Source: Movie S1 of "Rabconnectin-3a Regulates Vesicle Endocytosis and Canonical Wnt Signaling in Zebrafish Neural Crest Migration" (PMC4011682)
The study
The authors ask what Rabconnectin-3a, a protein that associates with the v-ATPase proton pump, does in neural crest cells of zebrafish embryos. They compare control embryos with embryos in which it is knocked down by a morpholino, and examine cell behaviour, intracellular vesicles and signalling.

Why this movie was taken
It is the control for a matching movie of a knockdown embryo. The embryo is a live, anaesthetised sox10:gfp transgenic, mounted in agarose; cytoplasmic GFP (shown here in grey) labels neural crest cells. Single panel, dorsal view, anterior to the left, cranial region. Spinning disk confocal, 40x objective; the methods give z-stacks of about 40 µm at 0.5 µm steps, every 2 min for 4 h, starting at about 13 hours post-fertilization. The file has 71 frames, fewer than 4 h at that interval would give, so the exact span is unsure. No clock or scale bar is visible in the first and last frames.

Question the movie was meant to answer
How do GFP-labelled neural crest cells in a control embryo behave over this period, in shape, position and movement?

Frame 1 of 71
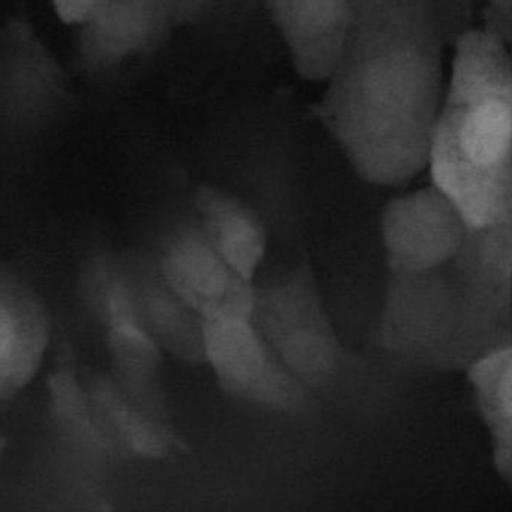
These are cranial neural crest cells, a population that arises at the dorsal edge of the neural tube. In vertebrates generally, they loosen their epithelial contacts, remodel adhesion and actin, put out blebs and protrusions, and migrate ventrolaterally to build facial skeleton, peripheral neurons, glia and pigment cells. Signals such as Wnt guide this transition, and their receptors are sorted through endosomes acidified by the v-ATPase, which is why a pump-associated protein like Rabconnectin-3a could matter. This control embryo sets the normal baseline: whether crest cells change shape, separate and travel when the protein is present.

At the start, the sox10:gfp cells sit in loose groups around unlabelled space that other tissue probably fills. Central cells are elongated, lie roughly parallel and touch along their flanks, so they are still neighbours and perhaps already polarised. Posterior cells are broader and more rounded, with mostly smooth borders, though one extends a short, fine process into the unlabelled space, suggesting protrusive activity. GFP fills cytoplasm and nucleus, and its level varies between cells, reflecting reporter expression, depth or both. A single frame cannot show whether any cell is migrating, and the midline is not identifiable here.

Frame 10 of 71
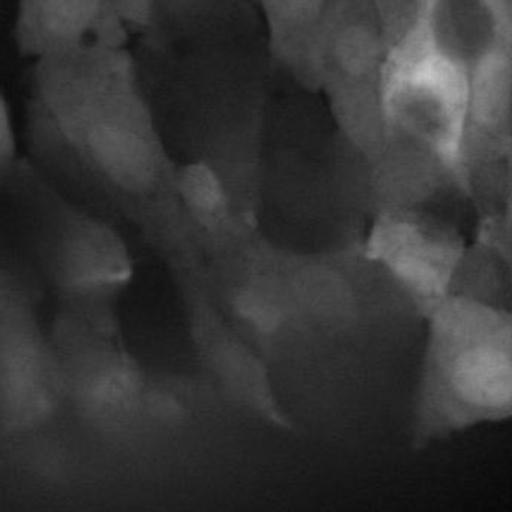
The crest cells are changing shape and shifting against one another, as expected of cells gaining motility. The brightest posterior cell goes from a broad, elongated body to a wedge, then draws out a narrow tail along its neighbour. The posterior cell lateral to it, at first only partly in view, becomes broadly triangular with a pointed corner. A central cell lengthens into a tapered process with a bright tip, probably a protrusion driven by actin, although GFP does not show actin itself.

Long cells also come into view anteriorly, aligned obliquely and still touching, so the group has not simply scattered. GFP-labelled cells now outline rounded unlabelled spaces, probably non-crest cells that they squeeze around.

The whole field meanwhile shifts anteriorly and, by about the same amount, medially, which is probably embryo growth or drift and opposes any lateral spread. Some changes could also be in depth: the central oval cell brightens, then shrinks from view, and a dark hollow replaces the bright cell's nucleus. Remodelling is therefore clearer than net migration, and no direction of travel is established yet.

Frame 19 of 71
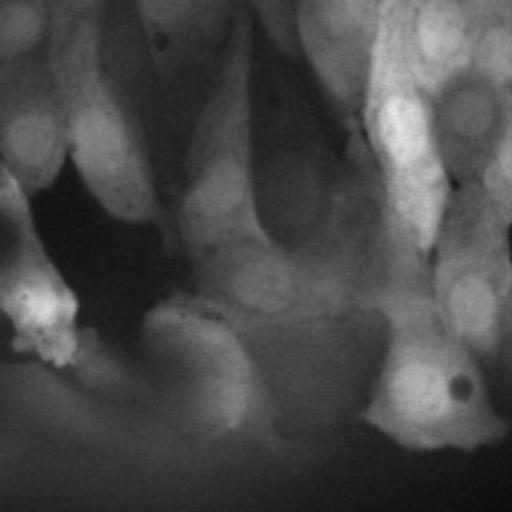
The crest cells are polarising and, at their free edges, becoming strongly protrusive. The anterior cell comes into view as a long spindle whose tip reaches away from the crowded group. The tip then stops advancing, and its front turns from a compact point into a cluster of small rounded lobes around a thickened body. These lobes look like blebs, in which cortical contraction pushes out membrane that has briefly come free of its actin cortex; zebrafish cranial crest cells are known to bleb before becoming elongated and protrusive (PMC8296657).

The lateral triangular cell of the posterior group instead puts out fine spikes and ends with a broad, pointed-cornered front, more like an actin-driven lamella. A round GFP-excluding body, perhaps a large vacuole, lies beside its nucleus.

The brightest cell lengthens between its neighbours, its nucleus bright again, so the earlier hollow was probably a depth effect or an overlapping unlabelled cell. Several cells taper toward the same sparse side, probably lateral. Nearby nuclei share a modest anterior shift that looks like tissue movement, but the spindle's body slides anteriorly more than twice as far and a dark gap widens behind it, so part of its travel is its own.

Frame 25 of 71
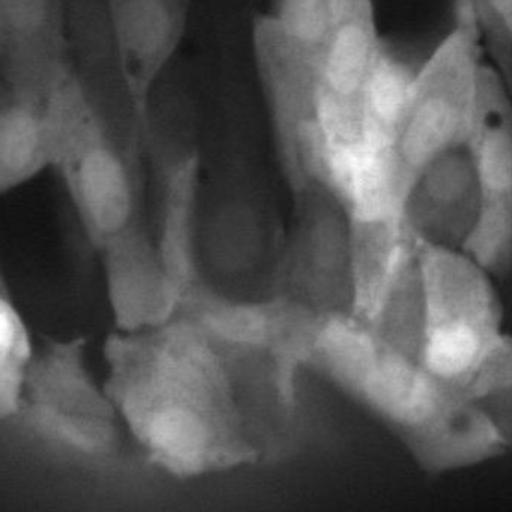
The crest cells now advance toward the sparse, probably lateral side, with fronts extending and at least one rear coming in. A central cell's long tapered tail shortens progressively by more than its neighbours shift, as expected if actomyosin contraction pulls in a trailing process, though tilt out of the plane could add to this. Much of the crowded group shifts the same way, so individual migration is mixed with tissue movement.

The anterior cell's lobes give way within a frame or two to a fine spike, then a smooth, blunt front, which fits short-lived blebbing giving way to other protrusions. The posterior vacuole-bearing cell changes from a triangle to a long oblique band, still touching neighbours behind.

Another anterior cell extends until its tip meets a broad, ruffled cell; a narrow cleft then opens between them. Crest cells elsewhere repel after contact, but one encounter cannot establish that here.

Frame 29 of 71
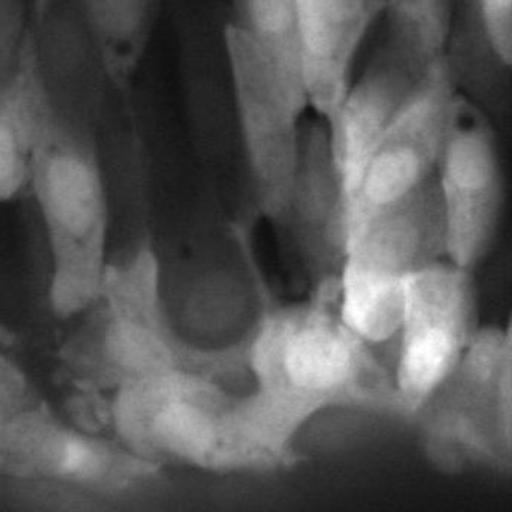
Individual crest cells are now migrating laterally past slower neighbours. Two dim cells show this best: a large central cell carries its nucleus and smooth, rounded front steadily outward, while a posterior one goes from round to wedge-shaped as it squeezes between brighter cells. Nearby nuclei make mainly the shared small anterior shift, so tissue movement cannot explain this advance. Both dim cells have visible nuclei, so some of the "unlabelled" spaces noted earlier are probably low-GFP crest cells.

The brightest cells narrow into a column whose front reaches the lateral group. Dark clefts open behind the column and beside the central cell, as expected if adhesions yield under traction, though a focal shift could add to this.

Contacts are also gained: the long tail keeps withdrawing into its lateral cell, whose front now abuts the shortened, oblique posterior cell, making a nearly continuous arc. Separation and new contact thus coexist. Anteriorly, the cleft fills with small irregular lobes, possibly blebs or cell fragments.

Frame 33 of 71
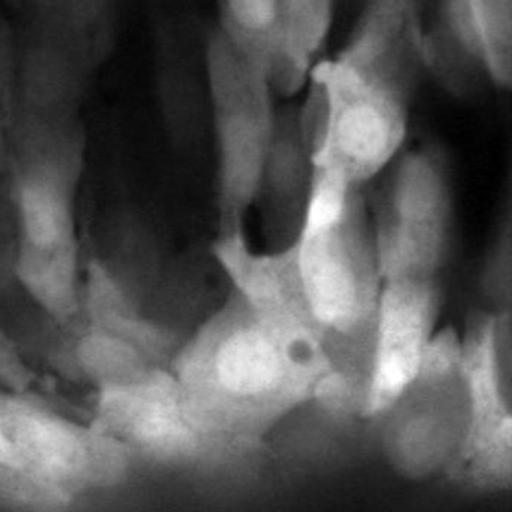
Crest cells are now pulling partly free of one another while neighbours spread along the gaps. The bright column resolves into separate cells joined by a narrowing neck. The upper cell compacts around its nucleus, leaving small knobs at the ends of a concave flank, and the lower one goes from a broad, blunt body to a slim teardrop. This fits contractile tension acting between remaining adhesion points, though the knobs could be blebs and some narrowing may reflect a changed focal plane.

The vacuole-bearing lateral cell broadens into a polygon that curves smoothly around a dim neighbour. An extension reaching medially to a pointed corner appears to belong to it, although another cell lying against it could look the same. Its nucleus travels anteriorly about twice as far as nearby nuclei, so this cell is moving on its own as well as with the tissue, closing on its anterior neighbour. Migration is therefore not only lateral.

The large dim cell loses its visible nucleus and smooth front, probably by being overlapped or leaving focus, but the small dark vacuole it carries stays visible. The vacuole pauses, then ends about half a nuclear diameter further lateral and slightly posterior while the tissue shifts anteriorly, so this cell is probably still advancing.

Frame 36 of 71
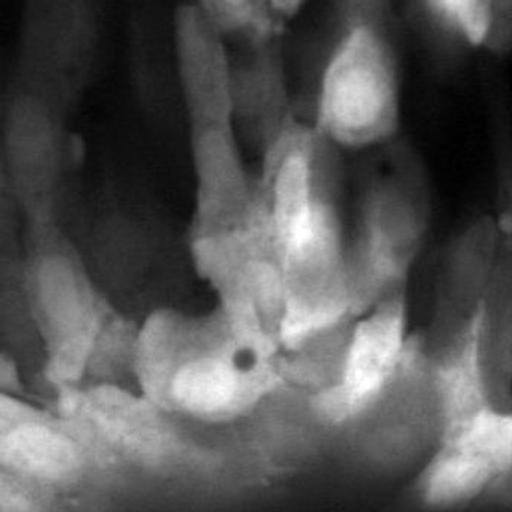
The bright column now all but breaks into two cells that move apart. The knobs on the upper cell are lost first and the neck stretches, and then the cell rounds its base and shifts medially while its former partner extends laterally. The knobs therefore look more like brief blebs or attachment points than lasting protrusions. Opposite movement cannot be shared drift, so rear adhesions are probably yielding under traction, although a thin link may remain out of focus. The lower cell's rounded front sharpens to a point, then broadens into an oblique edge along its neighbours, probably an actin-driven lamella.

The anterior elongated cell carries its nucleus steadily outward until its tip reaches the lateral arc, the clearest whole-cell lateral advance here. The vacuole-bearing cell swells into a smooth anterior lobe as its nucleus flattens, perhaps squeezed by neighbours.

An oval nucleus-like body appears within its supposed medial arm, so that arm may belong to a separate, overlapping cell. Granular cytoplasm there, briefly edged with fine spikes, closes the adjacent gap.

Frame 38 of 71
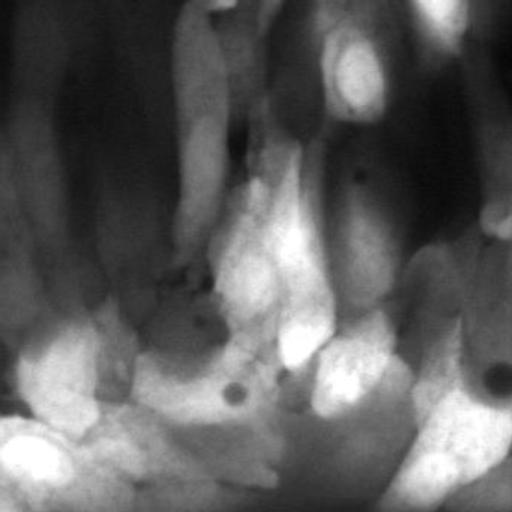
The crest cells keep advancing laterally, with fronts moving outward and rears drawn thin. The lower bright cell's oblique edge sharpens into a bright tip with a fine spike, then fills into a thick, rounded lobe while its rear tapers to a point. This suggests a brief filopodium-like probe followed by cytoplasm flowing forward, though an overlapping cell could add brightness. A thin bridge still joins it to its former partner at first and is then lost, completing their separation.

The granular region now has a clear oval nucleus and its own outline, confirming a separate cell. It narrows beside the bright cell as gaps open from its elongated anterior neighbour.

The vacuole-bearing cell thins into a crescent around a dim rounded body, and its nucleus becomes indistinct. The body carries a small dark vacuole like that of the large dim cell that had been advancing here, so it is probably that low-GFP cell returning to focus further lateral and perhaps pressing in. The anterior elongated cell shortens and broadens against the lateral arc, perhaps because contact slows its front while its rear catches up.

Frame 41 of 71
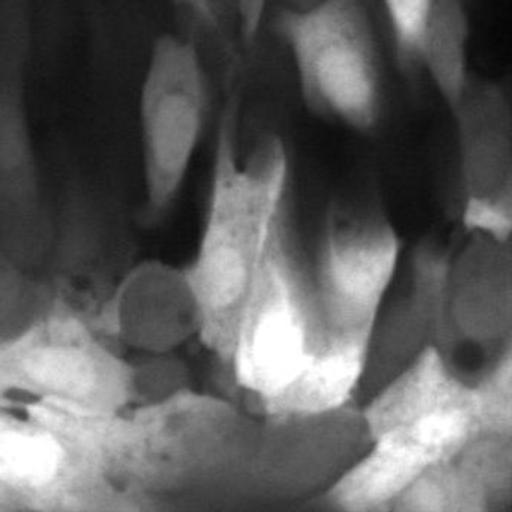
The brightest crest cell is moving its nucleus up behind its front. An oval, nucleus-like bright body starts in the cell's middle and slides laterally into the base by about one and a half nuclear diameters in three frames, while the surrounding tissue shifts anteriorly and barely medially. The base broadens and the rear thins to a strand. Rear contraction pushing, or the front pulling, the nucleus forward would explain this. A posterior neighbour brightens and meets its front, perhaps partly by entering focus.

The granular cell blebs at its free edge. A spike and a row of rounded lobes appear within one frame, shrink to a single knob and are then largely gone, leaving a ragged front with a corner touching the round dim cell. Its link to the vacuole-bearing cell is lost as that cell's crescent draws back into a broad lateral lobe.

The elongated anterior neighbour retracts its lateral tip beyond the shared shift and becomes a short spindle, so not every extension persists. The dim cell becomes nearly circular, perhaps released from squeezing or preparing to divide, but no division is visible.

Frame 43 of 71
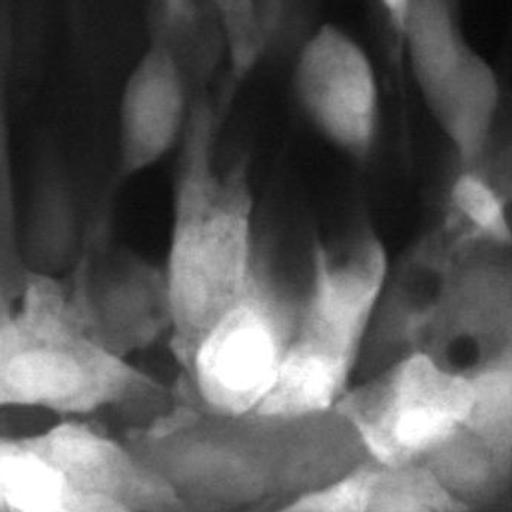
The brightest crest cell finishes bringing up its rear and compacts at its new lateral position. Its trailing strand disappears as the body rounds around a now sharply outlined nucleus, which advances slightly laterally while the tissue shifts anteriorly. Actomyosin contraction at the rear probably helped drive the nucleus forward, although GFP does not report force. A narrow oblique border now separates this cell from its posterior neighbour.

The upper central cell loses its medial arm and becomes a smooth ovoid, also moving slightly laterally. Behind it, a dimmer cell extends as a long, swollen body toward the lateral group.

The round dim cell turns irregular and indistinct without dividing, which weakens the mitotic reading. In the lateral arc, the broad granular sheet vanishes within one frame and a cleft then widens between the cells. Retraction or lost adhesion could cause this, but the abruptness and an emerging dim elongated cell suggest that a focal change contributes.

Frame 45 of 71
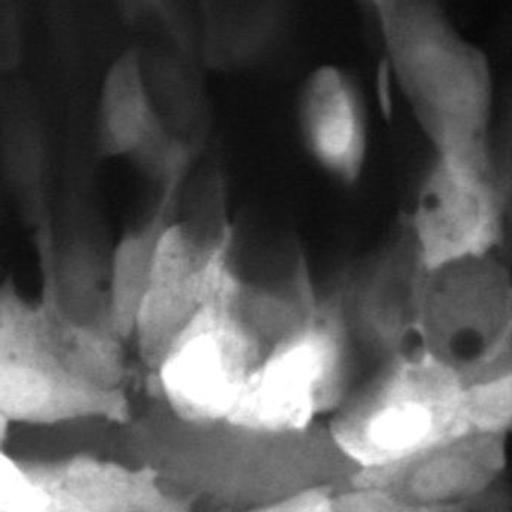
Crest cells are trying out protrusions quickly at their free edges, within minutes if the stated interval holds. The anterior arc cell replaces its smooth wedge with a fringe of fine spikes facing the gap, then withdraws most of them and becomes blunter, like short-lived actin-rich filopodia or retraction fibres. The posterior elongated cell's narrow end appears to spread into a broad granular front against a second round dim cell, the posterior one with a large vacuole, although an overlapping cell may contribute. A hollow GFP-rimmed loop projects from this front, then a GFP-excluding vacuole lies near the same edge. Ruffle closure with fluid uptake (macropinocytosis) is one possibility, but GFP cannot establish it.

The brightest cell shifts anteriorly about twice as far as the lateral nuclei, closing on the arc cell. Its posterior neighbour brightens and their border blurs, which suggests overlap or a focal change; they were already separate, so this is not evidence of division. The upper central ovoid slims and moves laterally without sharing the anterior shift, supporting independent migration.

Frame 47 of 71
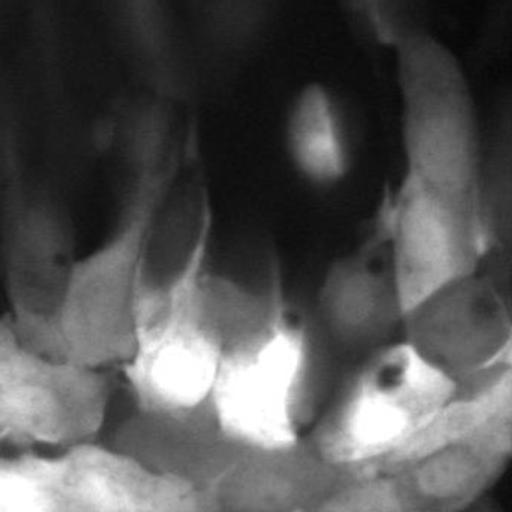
A crest cell in the lateral arc, the one with the bright nucleus, appears to take a large vacuole into its body. The GFP-rimmed hollow begins at its medial edge, is crossed by thin cytoplasm, and ends as a dark vacuole surrounded by cytoplasm, nearly half as far from the nucleus as before. This inward passage strengthens the macropinocytosis reading, although refocusing on an existing vacuole remains possible and fluid uptake is not shown.

The brightest cell rounds up, and its posterior neighbour pushes out a lateral lobe that fills into a broad, sharp-cornered front. Their border returns, so the earlier blurring was overlap or focus. More anteriorly, a narrow cell widens into a broad foot against the arc, probably a spreading lamella behind which its body tapers.

The granular front I gave to the posterior elongated cell now looks like a separate, overlapping cell: it has its own border and a nucleus-like body. Its tip wedges between two dim cells, and the round one becomes angular, probably squeezed.

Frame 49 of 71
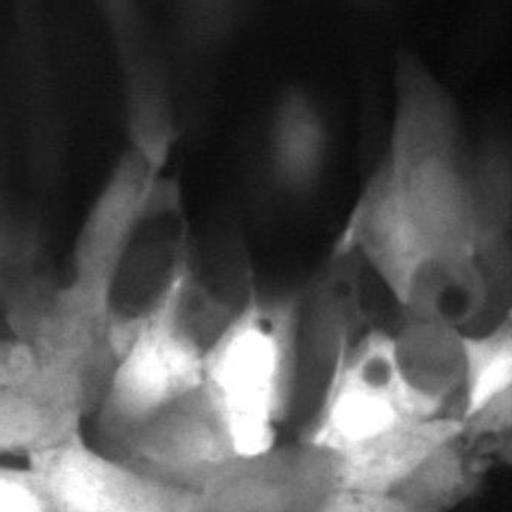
The crest cells keep driving laterally, and low-GFP cells now sit wedged between brighter ones. The more anterior dim cell, marked by a small vacuole, appears to stretch into a long column in the gap ahead. Its vacuole is carried laterally while nearby nuclei mainly shift anteriorly, so the cell itself probably migrates, but a darker body already fills that gap and may supply the column's lateral part. The vacuole-bearing arc cell meanwhile withdraws its anterior foot to a thin strip, perhaps yielding to this squeeze. An unlabelled or dim ovoid farther anteriorly also moves laterally more than its surroundings.

The bright posterior neighbour narrows its sharp-cornered front into a blunt column, so that broad spread was brief. More anteriorly, the foot against the arc loses its border, while a cell behind extends its tip to touch that cell's trailing end.

The arc cell's vacuole becomes smooth and round but stays equally far from the nucleus, fitting a closed compartment without further inward transport. Two round bodies now abut beside it, but overlap or refocusing explains them as well as division.

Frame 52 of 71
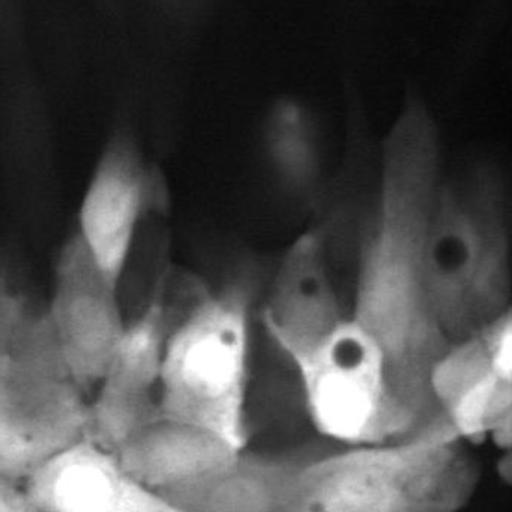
The crest cells further back are now following the leaders laterally, wedging between neighbours. The anterior cell that had just touched another's trailing end pushes its tapered tip well past it, alongside the dark ovoid, while its body fills into a spindle. The posterior elongated cell narrows from a wedge to a column as its end extends laterally. The tissue meanwhile shifts anteriorly and, nearby, slightly medially, so both advances are probably the cells' own, although the spindle's brightening suggests it also enters focus.

The arc cell rounds its lateral base but sends a thin, curved arm along the small-vacuole cell, so compaction and protrusion occur together. Its vacuole stays equally far from the nucleus, only sharpening.

The small-vacuole cell now has its own pointed outline and a lateral border, so the rest of the column in the gap belongs to a separate, dimmer cell. The two abutting round bodies no longer form a distinct pair, which weakens division further.

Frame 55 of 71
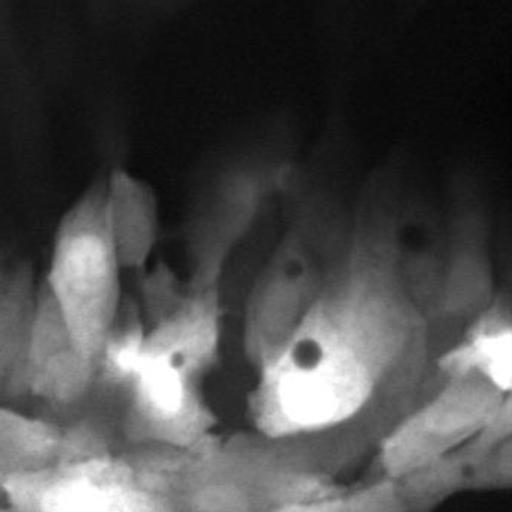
The crest cells keep moving laterally while contacts behind the front loosen. The anterior spindle cell gives the clearest case: its nucleus and tapered tip travel laterally together while neighbouring tissue shifts mainly anteriorly, so it is translocating its whole body.

The vacuole-bearing arc cell withdraws its thin arm to a stub, then loses it, and broadens posteriorly, although the overlapping posterior elongated cell may add to that width. Its vacuole stays about the same size and remains near the nucleus, so it looks like a persisting compartment.

The bright cell anterior to it carries its nucleus and small vacuole anterolaterally, beyond the shared shift. Its posterolateral corner, trailing in this anterior movement, swells into a brief bleb-like lobe, then becomes ragged as a dark space opens beside it; contraction and lost adhesion probably contribute, as may departure of the dim cell there. On its other flank, the medial end of an elongated neighbour brightens and overlaps it.

The small-vacuole cell's bright medial tip separates and moves medially while fading. It could be a shed fragment or another cell's retracting process.

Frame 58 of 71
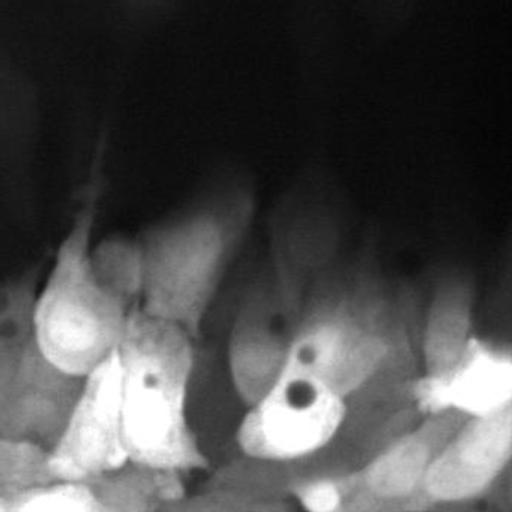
The crest cells continue laterally, with the anterior spindle cell now clearly polarised front to back. Its nucleus advances about twice as far as most neighbouring landmarks, which now also shift laterally, and its body rounds up ahead of a long, thin medial tail. Rear contraction pulling the body away from lingering adhesions would explain this teardrop, although part of the tail may simply have entered focus. The dim small-vacuole cell also outpaces the shared shift, wedging a rounded front against the arc cell.

Behind the bright anterior cell, a broader cell moves up and fills the gaps, leaving only a narrow cleft. The elongated neighbour on the bright cell's anterior flank, which had overlapped it, separates again behind a thin border, while the bright cell flares its posterolateral corner into a foot.

The vacuole-bearing arc cell compacts as a dimmer posterior neighbour becomes distinct; its ragged anterior edge sharpens briefly, then swells into a smooth, bleb-like lobe. A second, smaller vacuole appears medially, either newly formed or brought into focus.

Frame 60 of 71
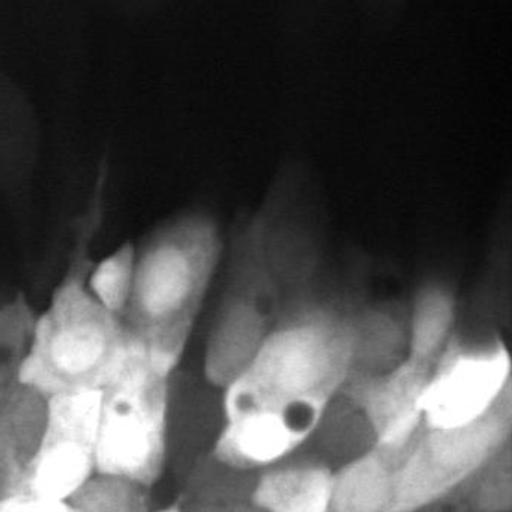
The crest cells are reorganising their interiors and edges while still shifting anterolaterally. In the arc cell, the smaller vacuole swings from the medial side to the anterior side of the nucleus, about halving its distance, while the larger one shifts toward the posterior edge. Their sizes barely change, so existing compartments are probably being carried by cytoplasmic flow, cell rotation or motor transport, although tilt could contribute. The cell's anterior lobe sharpens into a corner again, consistent with a brief bleb.

The anterior spindle cell loses its smooth teardrop shape and spreads into an angular front with pointed corners, probably through new adhesions; its thin tail persists. Its nucleus moves laterally but lags the shared anterior shift, so neighbours are sliding past it. The bright anterior cell meanwhile draws its flared foot into a straight-sided column.

The dim small-vacuole cell appears to draw its front and vacuole medially against the lateral trend. This could be retraction after contact with the arc cell, or a focal change.

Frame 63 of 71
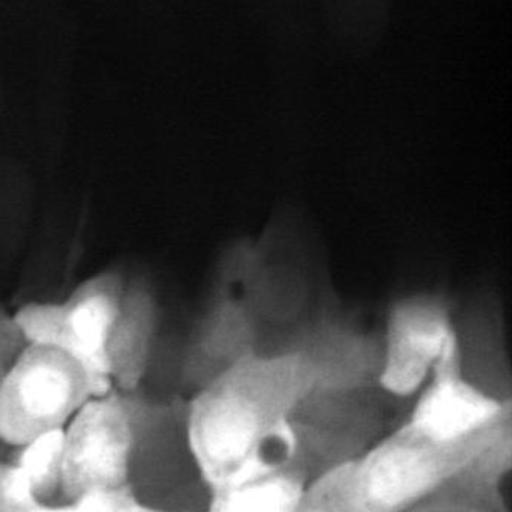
The crest cells alternate spreading with rapid compaction as the group shifts anterolaterally. The anterior spindle cell loses its pointed corners and rounds into a smooth oval, so its angular front was brief; contraction with lost adhesion would explain this. A narrow cleft opens against its lateral neighbour. The small wedge cell behind it puts out a blunt anterior lobe, then a knobbed lateral arm, filling the space it leaves. The long tail no longer visibly joins the oval cell, so it may be a broken retraction fibre or another cell's process.

Posteriorly, the column beside the brightest cell spreads as a granular front, then compacts into a blunt lobe. A gap opens, and the bright cell narrows to a triangle with a thin medial arm, probably under tension.

The arc cell's nucleus flattens and is lost as a medial neighbour's nucleus moves in; squeezing and focus may both contribute. Its large vacuole persists. The dim cell's vacuole again lags the lateral shift, which favours retraction or stalling.

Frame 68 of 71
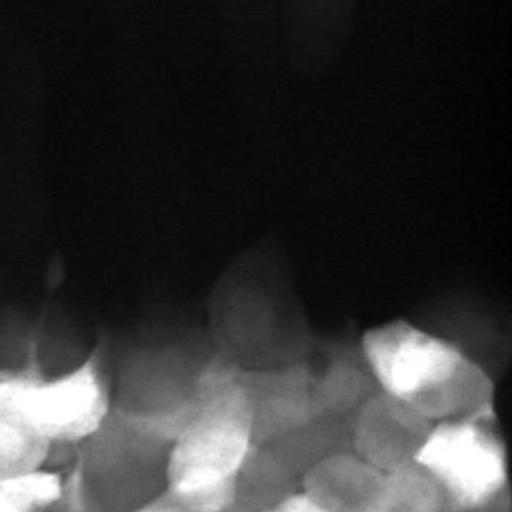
The crest cells keep translocating laterally while trailing edges stay tethered medially. The anterior wedge cell first thickens its knobbed arm into a long point along the oval cell. It then draws that point into its body and spreads across the oval cell, ending as a transverse band with a concave medial edge between two thin strands. Actomyosin tension between lingering adhesions would explain this scalloped rear. One strand joins the long tail, now beaded. That tail had tapered smoothly from the spindle cell, which is now oval, so the wedge cell may lie across it and its owner is uncertain.

The arc cell's large vacuole is carried laterally about three times as far as the neighbouring nucleus within two frames, then reaches the edge of view. The neighbour left behind stretches into a teardrop, its nucleus toward the lateral end.

Posteriorly, the granular column compacts, then spreads obliquely; a round dark body appears and fades, perhaps a vacuole or an overlapping cell. Several dim rounded cells replace the long oblique cell, and the brightest cell shrinks then reappears broad, so focal change probably contributes there.

